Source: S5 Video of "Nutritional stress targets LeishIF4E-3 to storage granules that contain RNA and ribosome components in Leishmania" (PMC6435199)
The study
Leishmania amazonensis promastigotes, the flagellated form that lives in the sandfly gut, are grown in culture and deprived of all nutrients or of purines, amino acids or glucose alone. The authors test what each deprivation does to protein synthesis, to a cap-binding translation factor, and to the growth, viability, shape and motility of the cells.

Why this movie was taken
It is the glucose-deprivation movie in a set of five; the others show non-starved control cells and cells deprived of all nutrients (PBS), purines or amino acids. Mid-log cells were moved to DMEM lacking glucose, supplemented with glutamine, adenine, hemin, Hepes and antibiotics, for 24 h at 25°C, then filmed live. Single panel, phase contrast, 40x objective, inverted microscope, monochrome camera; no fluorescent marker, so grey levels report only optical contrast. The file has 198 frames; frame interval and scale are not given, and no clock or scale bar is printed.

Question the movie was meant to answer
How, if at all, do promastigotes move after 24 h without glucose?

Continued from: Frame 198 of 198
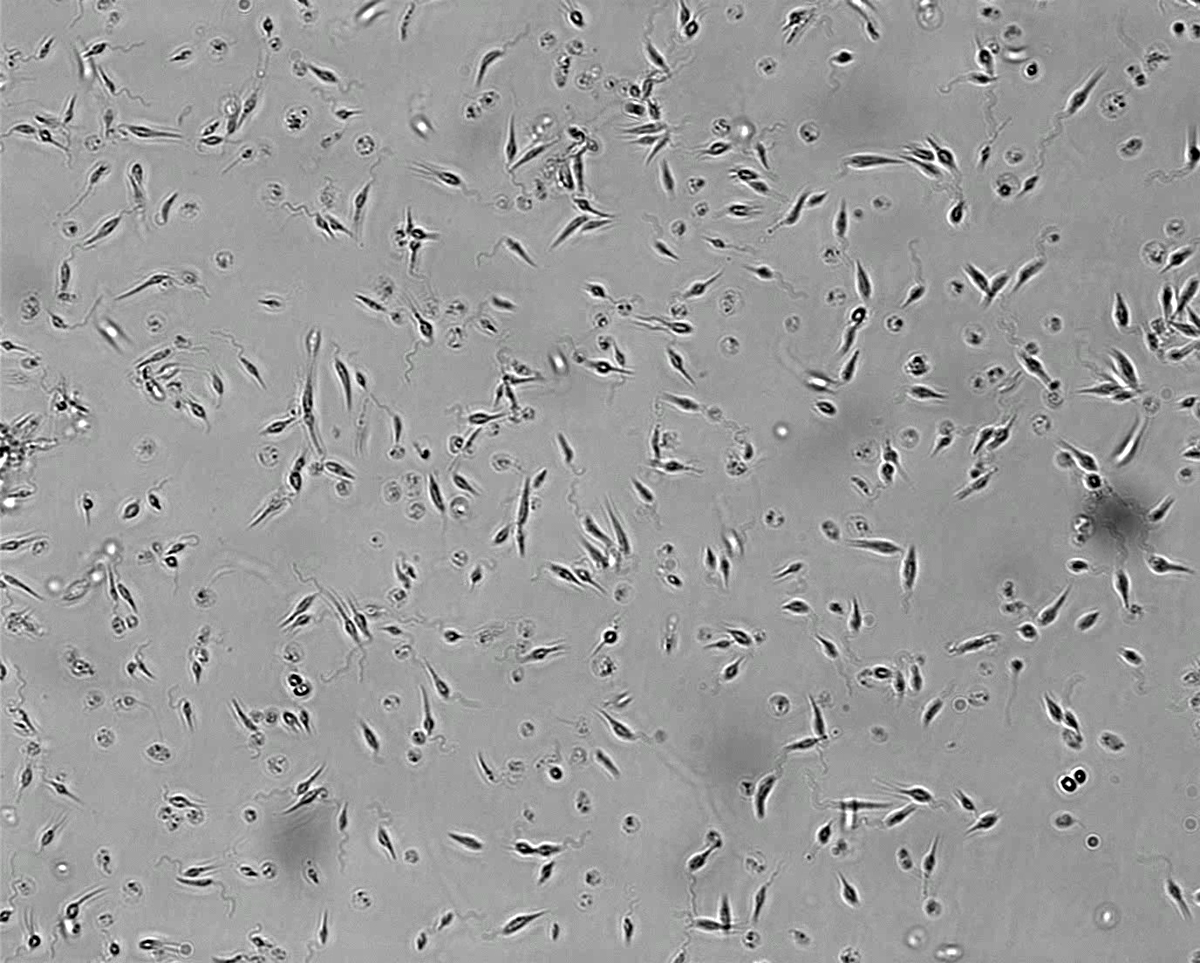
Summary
A *Leishmania* promastigote swims by bending its single flagellum with ATP-driven dynein. Without glucose, promastigotes can live, growing more slowly, by oxidising amino acids (PMC6070740). After 24 h in this medium, many cells keep the slender, tapered form, so their microtubule skeleton has largely survived; rounded, granular and probably damaged cells lie among them. Times are frame numbers because no clock or interval is given.

From frame 1 to 198 bodies stay at their sites, yet well over a dozen free flagella keep changing shape over still bodies (compare frames 1, 4 and 20; 60 to 80; 182 to 198). A stiff axoneme is unlikely to be bent so strongly by flow or thermal motion, so dynein is probably active. One cell near the lower-right corner beats and rocks its body through much of the movie (103 to 124). Others turn in place, each at its own time: an isolated cell above the star-shaped cluster (20, 57, 90, 135), a spindle below the chain (47, 128, 161) and the chain's end cell (29, 54, 123). A few flagella never change. Frames 21 to 45 are too compressed to judge thin flagella.

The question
The movie answers most of it. The cells still move their flagella and some turn on the spot, but none swims across the field. The largest displacements are slow creeps of one to two body lengths over the whole movie, not much more than the drift of rounded bodies.

The companion movies put this between fed and fully starved cells. Over 76 frames, about 24% of trackable spindles swung by more than 30 degrees here, against 81% in the non-starved control, 76% without purines, 53% without amino acids and 15% in PBS. Swimmers cross the field in the control, purine and amino acid movies, but not here or in PBS. Many control cells also sit in rosettes and stay put, so attachment is not peculiar to starvation. Each condition is a single field with no stated frame interval, and PBS has few trackable cells at lower resolution, so these are comparisons and not rates.

Glucose loss is thus linked to less turning and no swimming. Whether ATP is low, beating is altered or more cells are attached is not shown.

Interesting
Flagella bend without propelling the cells. The changes are often gradual over several frames, unlike a regular beat, which runs at about 20 to 25 per second tip to base in fed cells and near 5 base to tip (PMC7595685). The base-to-tip mode turns cells about a point without travel (PMC5110981), so a shift toward it, or a slow beat at low ATP, could explain this. I am fairly confident of the bending, although a rigid curved flagellum rolling on its axis could mimic some of it; confidence in either cause is low. High-speed imaging with an ATP sensor and glucose add-back would test this.

Activity is uneven: a few flagella, such as the hooked one on a close pair of cells, keep one bend throughout, beside others that flex. Damage, adhesion to glass or lower energy could explain them. Compare single-cell ATP and viability with flagellar movement.

Several pivoting cells turn about the flagellar end (frames 20 and 135), whereas the beating cell near the lower-right corner seems held by its rear. Flagellar attachment is a normal sandfly-gut behaviour in the adherent haptomonad form (PMC10195081), but nothing here shows that form. Non-adhesive glass and gentle flow, applied to fed and starved cells, would separate attachment from weak beating.

